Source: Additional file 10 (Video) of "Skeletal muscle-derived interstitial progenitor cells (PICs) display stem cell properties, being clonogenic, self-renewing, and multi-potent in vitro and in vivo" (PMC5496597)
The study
The authors isolate PW1+/Pax7– interstitial cells (PICs) from the hind limb muscle of 21-day-old C57BL/6 mice by magnetic sorting (CD45-negative, then Sca-1-positive), grow them in culture as bulk populations, single-cell-derived clones and sub-clones, and test their growth, marker expression and ability to differentiate.

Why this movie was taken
It is part of the test of muscle differentiation. It shows live cells of one clone, C9, after 5 days of directed myogenic differentiation. The stated protocol is gelatin-coated dishes in high-glucose DMEM with 2% horse serum, medium changed every 3 days. The single greyscale panel is transmitted light (it looks like phase contrast; the paper says only light microscopy for the related stills). There is no fluorescent marker, so brightness does not report any protein. There are 68 frames of 640 by 480 pixels; no clock or scale bar is visible, and the frame interval and pixel size are not stated.

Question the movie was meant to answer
What do the cells look like after myogenic differentiation, and is there any movement in the culture during the recording; if so, where and of what kind?

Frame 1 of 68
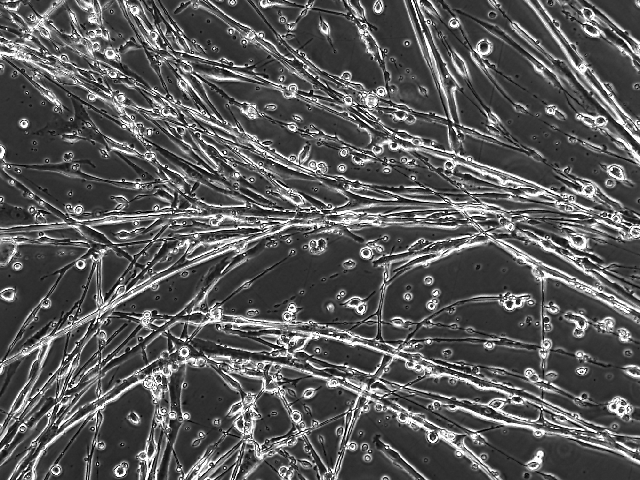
The culture descends from one muscle interstitial progenitor, clone C9, and after five days in low serum it looks largely like a network of elongated, myotube-like cells. In myogenic cells generally, mitogen withdrawal drives exit from the cell cycle. Myogenin and other muscle genes switch on, and the mononucleated myoblasts align and fuse into multinucleated myotubes. These then assemble sarcomeres and the membrane and calcium-store machinery that couples excitation to shortening, and mature myotubes can twitch without a nerve. The recording can test whether any of these cells have got that far.

Here, long thin cells run side by side in bundles that converge on a central cable and fan out again, as expected of aligning, fusing muscle cells. Straight strands spanning bare substrate between bundles suggest that the network is under tension. Small spindle cells remain unfused, and many round, refractile bodies are probably detached or dying cells and debris. Rows of dark fragments along one gap may be the remains of a process that retracted or broke.

Neither nuclei within single tubes nor striations can be resolved, so fusion and sarcomeres are inferred; tightly packed spindle cells could look similar. One still frame cannot show contraction. Any twitching should appear as repeated shortening along a fibre, tugging its attached neighbours, unlike drifting debris or slow crawling.

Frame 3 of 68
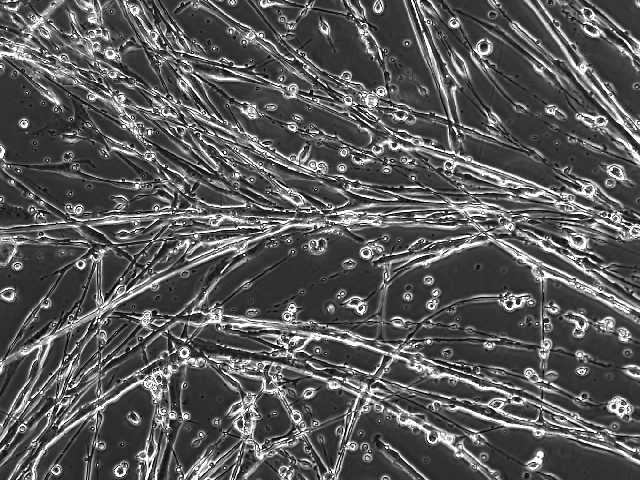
The muscle network twitches for the first time: the two lower fibre bundles shift, and the thin strand bridging the gap to the central cable's lower branch goes with them. The strand's dark core becomes a pale, smeared band, and its foot slides along the bundle, away from its side process, by about 2% of the strand's length, while its top holds. Round cells on the lowest bundle move sideways. The long oblique fibre that joins the central cable on the side-process side, and fibres in the dense mat beyond the cable, shift slightly too. Loose round bodies stay sharp and still, so a stage shift or general refocus is unlikely.

Along the bundle that carries the strand, cells attached where a steep cable crosses slide away from the side process, while fibres farther out slide slightly back toward it. That stretch therefore shortens by about 1%, as a contracting myotube would, and the strand looks like a passive passenger. The abruptness, within about one frame, argues against crawling. Calcium release and actomyosin are not visible, and one displacement cannot establish a twitch. Recovery and repetition would support it, whereas lasting slack would suggest detachment.

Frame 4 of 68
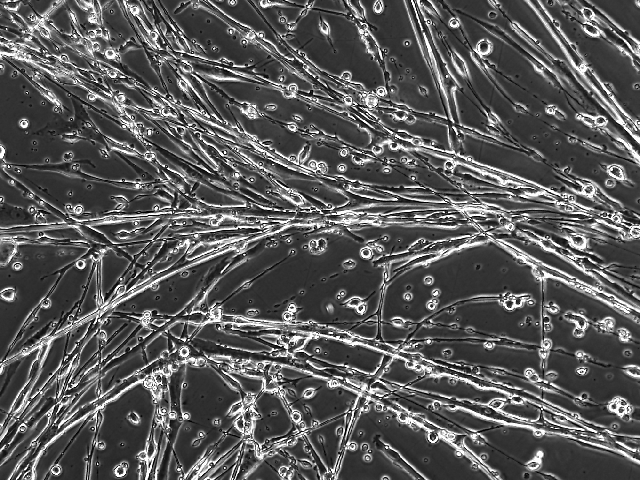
The strand bridging the gap has recovered within one frame. It was a pale smear, but its dark core is sharp again, its foot has slid back toward the side process, and it bends slightly where that process joins it. This reversal weakens the earlier alternative of detachment or lasting slack.

The lower bundles return at the same time: their attached round cells and a fine process crossing between them, blurred before, are now distinct. The two sides of the stretch that had shortened move apart again. The oblique fibre and the mat beyond the central cable also come back to rest. Loose bodies in the gap barely changed, so fluid flow or a stage shift is an unlikely cause. These fibres are therefore either mechanically linked or contracting together.

A brief myotube twitch fits best: calcium release drives actomyosin shortening, then calcium pumps return it to the store and the fibre relaxes, letting tension restore the strand. Calcium is not visible here, and the outline of the single cell that pulled cannot be drawn. One out-and-back movement doesn't establish a rhythm; repetition at this site would.

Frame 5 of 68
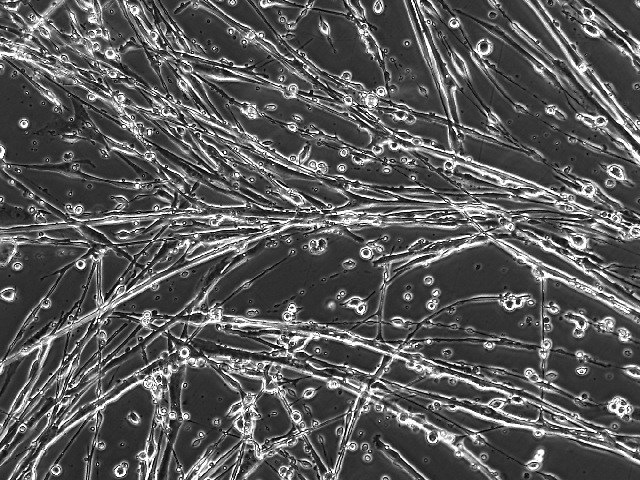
The lower bundles are already moving again, two frames after the first twitch peaked, while the bridging strand has barely started to follow. The edges and attached round cells of the lowest bundle smear, from where the steep cable crosses it and along its far side, and the bundle shifts about half as far as in the first twitch. The fine process between the two lower bundles fades. Spindle cells and round bodies just beside them stay crisp. The strand keeps its attachments and most of its core, but its foot has slid slightly away from the side process.

Fibres that move before the strand are probably the pullers, with the strand trailing as its slack is taken up. This looks like the onset of another contraction, though a small tug that goes no further would look the same so far. The oblique fibre that joins the central cable has hardly moved, so it may follow later or act separately; one frame can't settle that.

One loose, out-of-focus body in the gap shifts by itself, as expected of something floating.

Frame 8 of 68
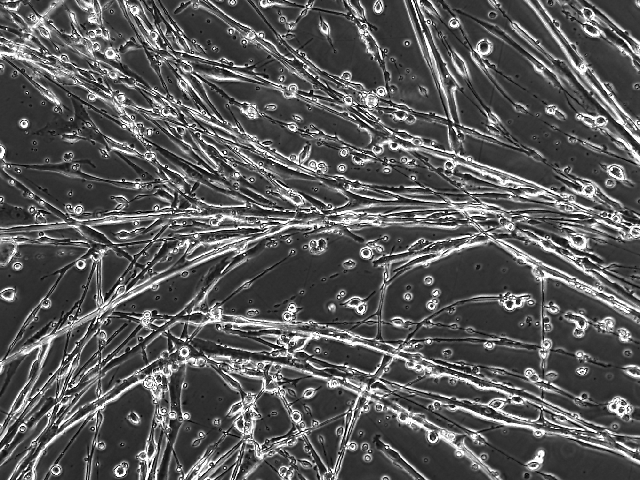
The muscle network completes a second twitch in this interval. At frame 6 the bridging strand shows a pale, doubled core and the lowest bundle is heavily smeared, as expected if the frame caught them mid-movement. At frame 7 the strand is pale and straight, and its foot has again slid away from the side process. By frame 8 its dark core, bend and side process are back. The same stretch of the lower bundle, just past the steep crossing cable, shortens and lengthens again, so the pull recurs at the same place. That repetition makes a contracting myotube there much more likely than drift or detachment.

The oblique fibre joining the central cable shifts as well, straightening between its crossing points by frame 6. It is still displaced at frame 8, when the strand is back at rest. A fibre merely dragged by the lower bundle should have been released with it, so the oblique fibre probably contracts itself, a little out of step, or recoils more slowly.

The loose body in the gap has come into better focus and moved, while the attached cells around it stayed put, so it is probably drifting or settling in the medium.

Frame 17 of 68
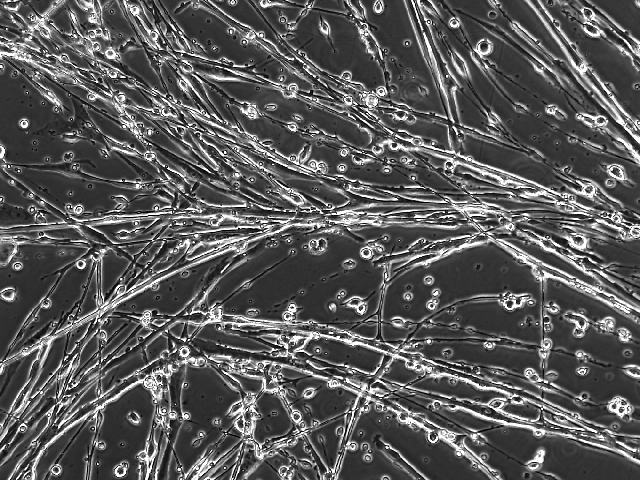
The lower bundles twitch twice more, so the contraction now recurs regularly at one site. The bridging strand is pale and straight at frames 11 and 12, with its foot slid away from the side process, and is restored by frame 13. It softens slightly at frame 15, and at frame 16 shows a doubled, pale core while the lowest bundle smears strongly; all is sharp by frame 17. Both attachments and the fine side process survive, and the loose round cells stay crisp.

This repeated displacement and recovery fits a contracting myotube, with the strand as a passive, taut link tugged through each cycle of calcium release, shortening and relaxation. Drift, crawling or detachment would not reset it each time.

The oblique fibre joining the central cable moves with both twitches, and at frame 13 is again displaced after the strand has returned. Its lag repeats that of the previous twitch, which supports a second contractile unit or a slower recoil. Twitches near frames 3, 7, 11 and 16 are four to five frames apart, a fairly regular pace so far.

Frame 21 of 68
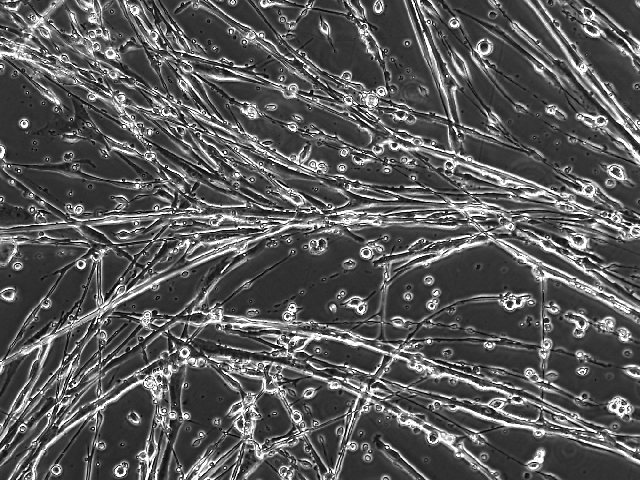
The muscle network is twitching again, and the movement reaches well beyond the bridging strand. The strand keeps its dark core through frame 19, softens at frame 20 and is pale by frame 21, when its lower part and side process can barely be made out. Round cells on the lowest bundle shift sideways and lose their outlines. The lower bundle shortens by about 1% just past the steep crossing cable. The strand's top and the fibres it hangs from stay sharp and still, as do loose bodies in the gap, which argues against a general refocus.

The oblique fibre joining the central cable, and fibres in the dense mat beyond it, move in the same frame. The oblique fibre straightens between its crossing points, which looks more like its own tension rising than a sideways drag. So either one contraction is transmitted widely through linked cells, or several myotubes fire almost together. In rat myotube cultures, neighbouring cells can be electrically connected and fire in near synchrony [PMC5095645].

Twitches near frames 3, 7, 11, 16 and 21 keep a spacing of four to five frames. Relaxation has not yet been seen.

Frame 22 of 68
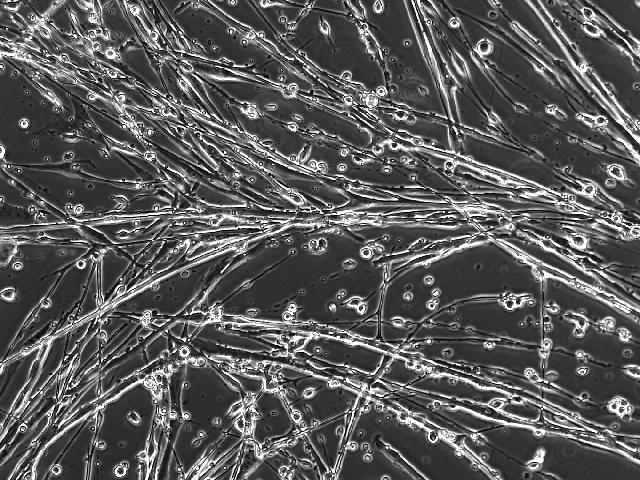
The twitch has relaxed: the bridging strand, displaced one frame ago, has its dark core and fine side process back, supplying the recovery missing from my last note. The strand builds up its excursion over about two frames and recovers within one, too quickly for crawling.

The strand also shows a direction. While displaced it ran straighter, and now it bends toward the side process again, its foot shifting the same way along the lower bundle while its top and the loose cells nearby stay put. The lower fibres, whose attached round cells are distinct again, probably carry the foot as they shorten and release it as calcium is pumped back into its store. Elastic tension in the strand and side process would then restore the bend.

Cells at the steep cable's crossing slide back toward the side process while fibres farther along slide the other way, so the stretch between them lengthens again. This points to that stretch of the lower bundle as a likely source, though the outline of a single myotube cannot be followed there.

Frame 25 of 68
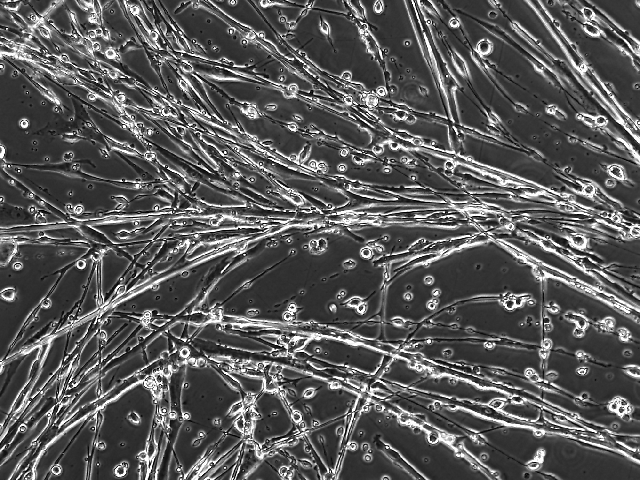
The muscle network has begun another twitch only a few frames after the last, and the order of movement again points to the lower bundles. The bridging strand stays relaxed through frame 23, with a dark core, side process and bend. At frame 24 the lowest bundle's edges and attached round cells smear, while the strand keeps its core and its foot has only started to slide. By frame 25 the strand is pale and straighter, its side process has faded, and its foot has slid away from that process by about 2 to 3% of the strand's length. Loose bodies in the gap stay put.

The oblique fibre joining the central cable is still at rest at frame 24 and fully displaced at frame 25, so it starts after the lower bundles, as it relaxes after them. This order, about one frame in a coarse recording, makes the lower bundles the likely first site, with the strand following as its slack is taken up.

Twitches near frames 3, 7, 11, 16, 21 and 25 remain four to five frames apart, a loosely regular pace such as a membrane repeatedly drifting to threshold could set. Relaxation of this twitch hasn't been seen yet.

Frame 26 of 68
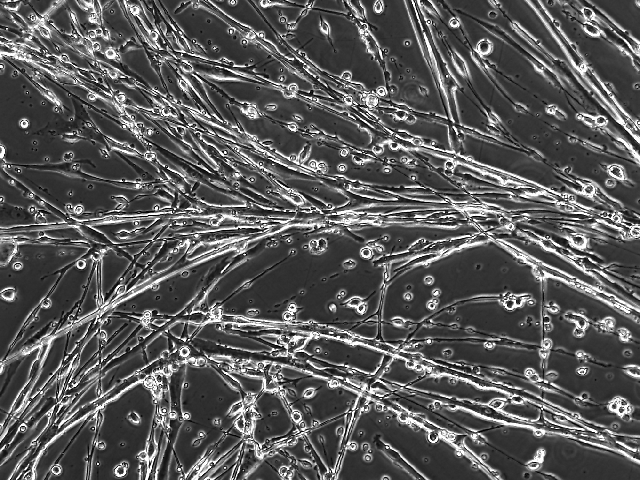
The twitch has ended: within one frame, the lower bundles and the strand tied to them return together to their resting state, completing the cycle that began around frame 24. The strand regains its dark core, bend and side process, and its foot slides back toward that process while its upper anchorage hardly moves. Round cells stuck along both lower bundles become distinct again. The loose bodies and the spindle cell beside the strand hold their places.

The oblique fibre joining the central cable is only about halfway back, so it again relaxes later than the lower bundles. Its late return, also seen at frames 8 and 13, is hard to explain if it is simply dragged by them. A second myotube contracting slightly out of step would do it, as would slower recoil in a longer fibre.

A fixed top and a travelling foot support the idea that the lower fibres pull the strand. Relaxation takes about one frame there, as expected if calcium is rapidly pumped back into its store, crossbridges release and stretched neighbours recoil elastically. The return to nearly the same shape suggests that the attachments are surviving repeated load. Calcium and sarcomere shortening remain inferred.

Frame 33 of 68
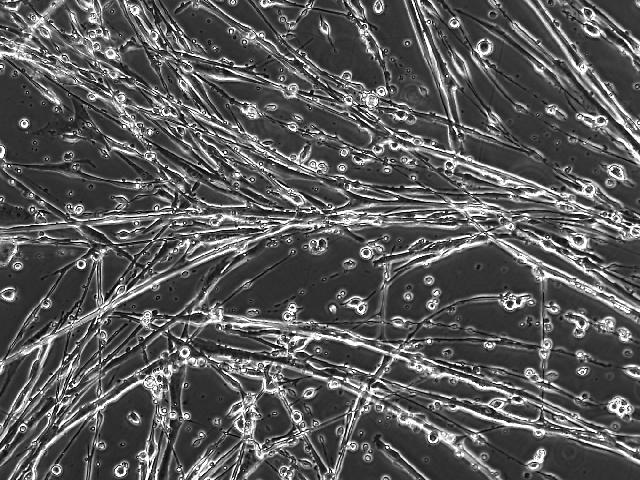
The lower bundles are twitching again after a pause, pulling the bridging strand with them. The strand keeps its core at frames 31 and 32, but at frame 32 the lowest bundle has already begun to shift. By frame 33 the strand is pale and straighter, its side process has nearly vanished, and its foot has slid away from that process while its top and the loose bodies nearby hold still. Fibres on the side-process side of the foot are dragged toward it, and the stretch past the steep cable shortens again. The oblique fibre joining the central cable moves only at frame 33. Lower bundles first and oblique fibre later is the order seen at frames 24 and 25; relaxation hasn't been seen yet.

At frame 29, round cells on the lowest bundle lose their outlines and the strand softens a little, but neither is displaced. This was probably a weaker contraction, or a twitch caught only in passing between exposures. If it counts, movements near frames 21, 25, 29 and 33 are four frames apart, which continues the pace held since the start of the recording.

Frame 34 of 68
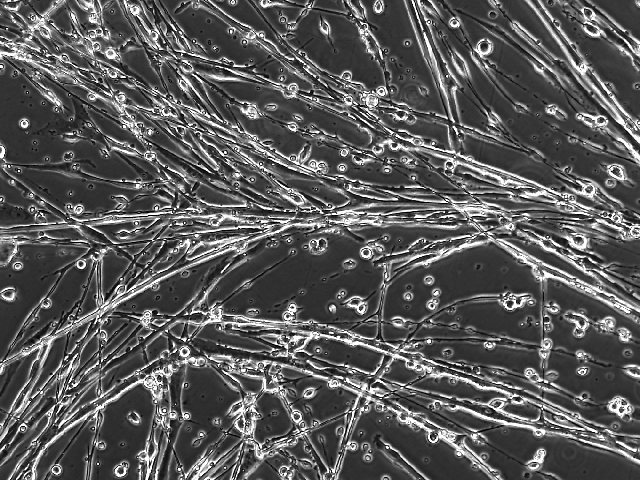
The lower bundles have relaxed and let the bridging strand go, completing the twitch seen at frame 33. The strand regains its dark core, its bend and its side process, and its foot slides back toward that process while its top and the loose cells in the gap stay put. Round cells attached to the bundle on the far side of the foot, and a fine process crossing between the two lower bundles, also become distinct again, so these linked cells were probably carried by the same contraction. The oblique fibre joining the central cable is back at rest too. Its lag, visible after some earlier twitches, is not caught this time, probably because of when the frame was taken.

The return to nearly the same position after each twitch fits elastic recoil once calcium is pumped back into its store and crossbridges detach. The full pull fell in only one sampled frame, so the recording is too coarse to compare shortening and relaxation speeds. The pulling stretch lies in the lower bundle past the steep cable, but which cell or cells in it contract remains unknown.

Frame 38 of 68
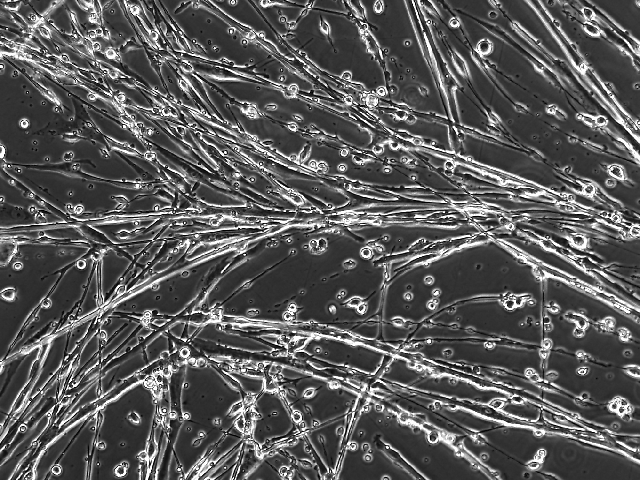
The lower bundles are moving again after about three resting frames. Through frame 37 the bridging strand keeps its dark core, bend and side process, and the round cells stuck to the lowest bundle stay distinct. At frame 38 those round cells smear together, mainly beyond the steep crossing cable, and the bundle above shifts too. The strand is paler and straighter and its side process is fainter, but its foot has slid only about a third as far as in the full pulls. Loose bodies in the gap stay crisp.

The oblique fibre joining the central cable is displaced nearly as far as before, so the contraction is not weak everywhere; it loads the strand less than usual. Different myotubes may dominate successive twitches, or this frame may catch the strand partway through its travel.

Activity near frames 21, 25, 29, 33 and 38 keeps the four- to five-frame spacing seen from the start. A membrane that slowly depolarises to threshold, or calcium stores that must refill, could set such a pace, but neither is visible. Relaxation hasn't been seen yet.

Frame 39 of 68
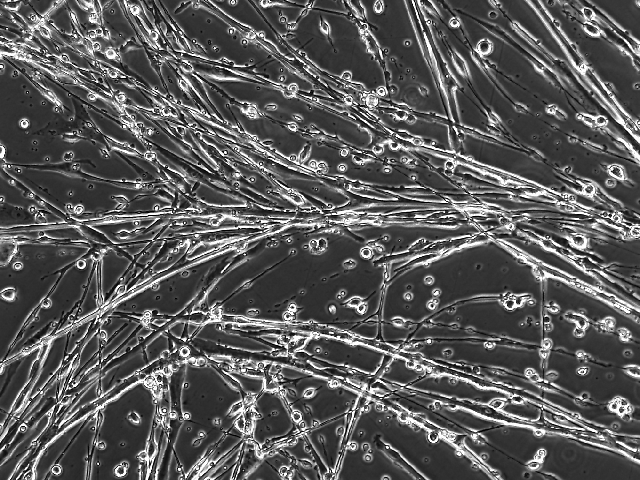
The lower bundles have relaxed, ending the movement seen at frame 38. The round cells stuck to the lowest bundle beyond the steep crossing cable separate into distinct outlines again. The fine process strung between the two lower bundles, lost while they moved, is sharp along its length. The bridging strand regains its dark core, bend and side process. Its foot slides back too, though only about a third as far as after the full pulls, while the loose cells in the gap stay put. The oblique fibre joining the central cable returns in the same frame.

The strand never went fully pale, so frame 38 was probably not the start of a larger pull, as I had allowed. It may have been a twitch dominated by fibres poorly coupled to the strand; a brief peak between frames could also have been missed. Either way, the lowest bundle moved more than the strand, which keeps the likely puller among the lower fibres. Quick recovery again fits calcium reuptake, crossbridge release and elastic recoil, all inferred here.

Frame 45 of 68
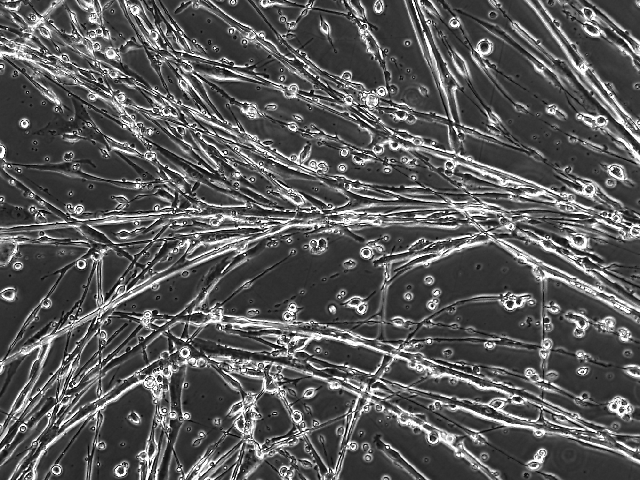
The lower bundles twitch twice in this interval, with a full recovery between. The lowest bundle begins to smear at frames 40 and 41, and at frame 42 its round cells blur together beyond the steep crossing cable while the strand pales and its side process fades. All are distinct again by frame 43. At frame 45 the strand is pale and straighter, its foot has slid fully away from the side process, and the side process has almost vanished. Loose bodies in the gap stay put.

At frame 45 the lowest bundle's round cells look sharper than at frame 42, but they are displaced about twice as far. Frame 45 therefore probably caught the bundle near the peak of its shortening, and frame 42 caught it in motion. The blur is a guide to speed during the exposure, not to the strength of the contraction. The stretch of the lower bundle past the steep cable shortens by about 1% again, and the oblique fibre joining the central cable moves in both twitches.

Movements near frames 25, 29, 33, 38, 42 and 45 come three to five frames apart, which supports a loosely regular pace, probably set by repeated membrane firing and recovery of the calcium store. Coarse sampling blurs the exact intervals, and relaxation from the latest twitch hasn't been seen yet.

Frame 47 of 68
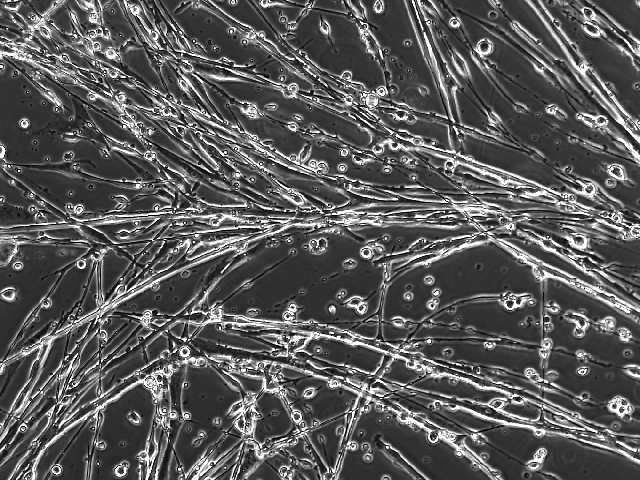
The lower bundles finish the twitch caught at frame 45, and the strand follows them back. At frame 46 the strand is still pale with a doubled core, and its foot has returned about two-thirds of the way toward the side process. The round cells on the lowest bundle have come back by a similar fraction and smear more than at frame 45, as expected of cells recoiling during the exposure. By frame 47 these cells are distinct, and the strand has its dark core, bend and side process again, while the loose cells in the gap stay put.

Strand and lowest bundle therefore relax together here, which keeps them mechanically linked and needs no second contraction between them. Release fits calcium being pumped away and crossbridges detaching, both inferred.

The oblique fibre joining the central cable is different: at frame 46 it is still as far displaced as at frame 45, and it returns only by frame 47. It again relaxes after the lower bundles, as at frames 8, 13 and 26. A second myotube firing slightly out of step, or slower recoil of that fibre, could explain this.

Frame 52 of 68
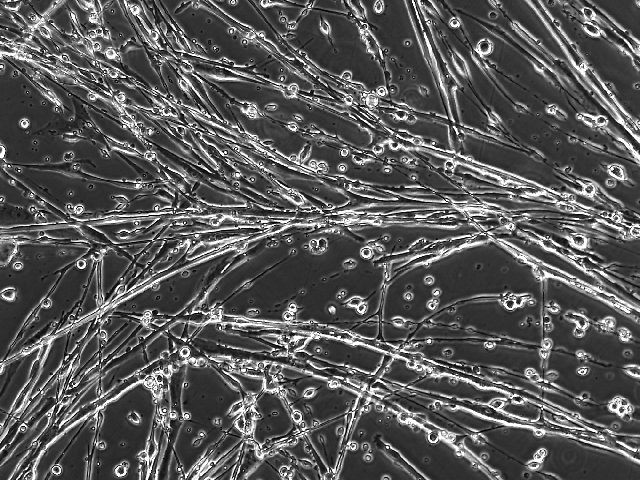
The lower bundles are resting for longer than at any time so far, and only at the end of the interval do they stir. From frame 47 through frame 51 the bridging strand keeps its dark core, bend and side process, its foot holds its place apart from slight shifts around frame 48, and the round cells on the lowest bundle beyond the steep crossing cable stay distinct. At frame 52 that bundle shifts and blurs slightly and the strand's foot begins to slide, which resembles the onset seen one frame before earlier pulls. The oblique fibre joining the central cable is still at rest.

The last full twitch peaked around frame 45, and until then movements had come three to five frames apart. One expected twitch is therefore missing, or was too brief to fall within an exposure. The myotube membrane may have failed to reach firing threshold, or its calcium store may have been recovering for longer, but neither can be seen here.

The strand rests in nearly the same shape as between earlier twitches, so the pause does not come from a lost attachment to the lower fibres.

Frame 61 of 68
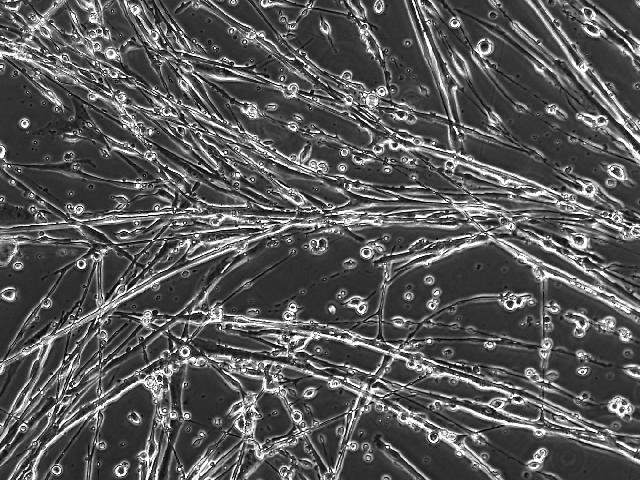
The lower bundles have resumed twitching, so the long pause was temporary and the contractile machinery still works. The bridging strand, almost at rest at frame 52, is pale and straighter at frame 53, with its side process almost gone and its foot slid fully away from that process. Its dark core and bend are back by frame 54. After a second quiet stretch, the strand is pulled again at frame 59, is still partly displaced and doubled at frame 60, when the lowest bundle is most smeared, and is restored by frame 61. Loose cells in the gap hold their places.

Each pull shortens the same stretch of the lower bundle past the steep cable. The oblique fibre joining the central cable moves with both, and at frame 60 reaches its largest displacement while the strand is already on its way back, so it again runs later.

Between frames 54 and 58 the bundles show no clear twitch. Clear pulls near frames 45, 53 and 59 are eight and six frames apart, wider than the earlier three to five, so the pace has become slower or more variable. The myotube membrane may be taking longer to reach threshold, or its calcium store to refill, though neither is visible.

